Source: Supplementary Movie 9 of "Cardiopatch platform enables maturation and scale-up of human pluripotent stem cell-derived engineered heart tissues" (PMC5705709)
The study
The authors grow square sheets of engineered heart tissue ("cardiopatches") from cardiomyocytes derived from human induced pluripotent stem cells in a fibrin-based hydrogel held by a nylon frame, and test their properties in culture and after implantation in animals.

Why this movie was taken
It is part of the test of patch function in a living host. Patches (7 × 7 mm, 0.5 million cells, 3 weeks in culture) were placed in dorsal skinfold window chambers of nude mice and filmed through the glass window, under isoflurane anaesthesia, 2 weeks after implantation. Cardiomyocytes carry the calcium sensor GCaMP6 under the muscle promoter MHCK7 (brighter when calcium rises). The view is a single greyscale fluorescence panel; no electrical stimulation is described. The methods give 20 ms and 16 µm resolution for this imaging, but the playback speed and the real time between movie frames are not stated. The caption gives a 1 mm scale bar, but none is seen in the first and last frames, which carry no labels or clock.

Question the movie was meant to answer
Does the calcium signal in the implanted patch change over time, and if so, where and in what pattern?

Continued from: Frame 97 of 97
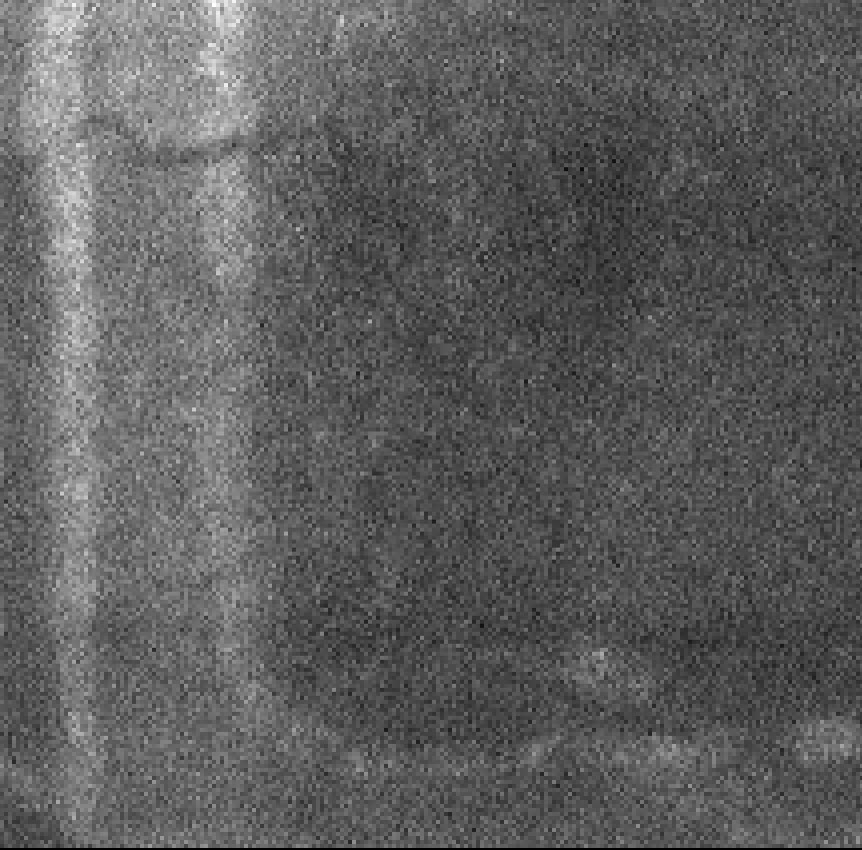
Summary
Two weeks after implantation, the hiPSC-cardiomyocytes still cycle calcium: the movie captures one GCaMP6 transient, shared by the whole visible patch, between two quiet periods. The muscle rests through frame 31 and starts to brighten everywhere at frame 32. The strip between the bands crests at about frames 42–44 and the sheet at about frames 44–47. Half of the rise is lost by about frame 53 in the strip and 56 in the sheet, 90% by about frames 69–75, and a few percent remain at the end. At an assumed 20 ms per frame, onset is near 0.62 s, the transient lasts about 0.8 s to 90% decay, and 1.3 s pass from onset without a second beat. That timing is plausible: in the paper's Supplementary Movie 10, which carries a clock, GCaMP6 in a patch on a rat heart peaks about 0.16 s after onset and loses half of its rise in about 0.19 s.

Entry through L-type channels and sarcoplasmic reticulum release probably drive the rise, and SERCA and the sodium-calcium exchanger the slower fall; calcium leaving the sensor prolongs it. Gap junctions are the likely cause of the shared timing, although neither these molecules nor voltage was measured. Contraction was not established: the presumed vessel keeps its course, and the tiny apparent shifts at the crest could come from the brightness change itself.

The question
Yes, the calcium signal changes over time. Frames 1–31 show rest; frames 32–33 show onset within about one frame in the strip, the sheet and the corner, with no end leading. The peak rise is about 50% above rest in much of the strip, about 60% in the sheet beside the inner band, about half in the middle and about a quarter in the corner by the patchy edge. Decay is graded, earliest between the bands and near the patchy edge and latest in the muscle farthest from the bands. The shared onset favours coupled muscle over independent flickering. Activation direction and speed are unresolved: at the 25–30 cm/s this group reports for cultured patches, a wave would cross a few millimetres within one 20 ms frame. One event cannot establish rhythm.

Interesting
The strip crests and starts to recover a few frames before the sheet, although both start together and then decay with about the same time constant, 10–11 frames. This suggests that the sheet keeps supplying calcium for longer, perhaps through a longer action potential, and not that it clears calcium more slowly. I am confident of the delay, but not of its cause. The strip may be muscle growing in or along the frame side, where anchoring and load differ; that is a guess. Simultaneous voltage and calcium mapping over several beats would test it.

Muscle inside the corner joins the beat on time, but with roughly half the relative rise of the sheet or less. Myocytes there may be sparse, deep, poorly perfused or weakly expressing, and scattered glow from neighbours may supply part of the signal. Histology for troponin, GCaMP6 and vessels could test this.

At the crest, the sheet shows a fine mosaic of brighter patches and short streaks, which repeats closely between independent sets of frames and so is real, not noise. It has only a weak common direction and partly matches the resting pattern, so it may reflect uneven cell density, expression or overlying tissue; aligned bundles are not shown. Staining sarcomeres and connexin 43 in the same area would help.

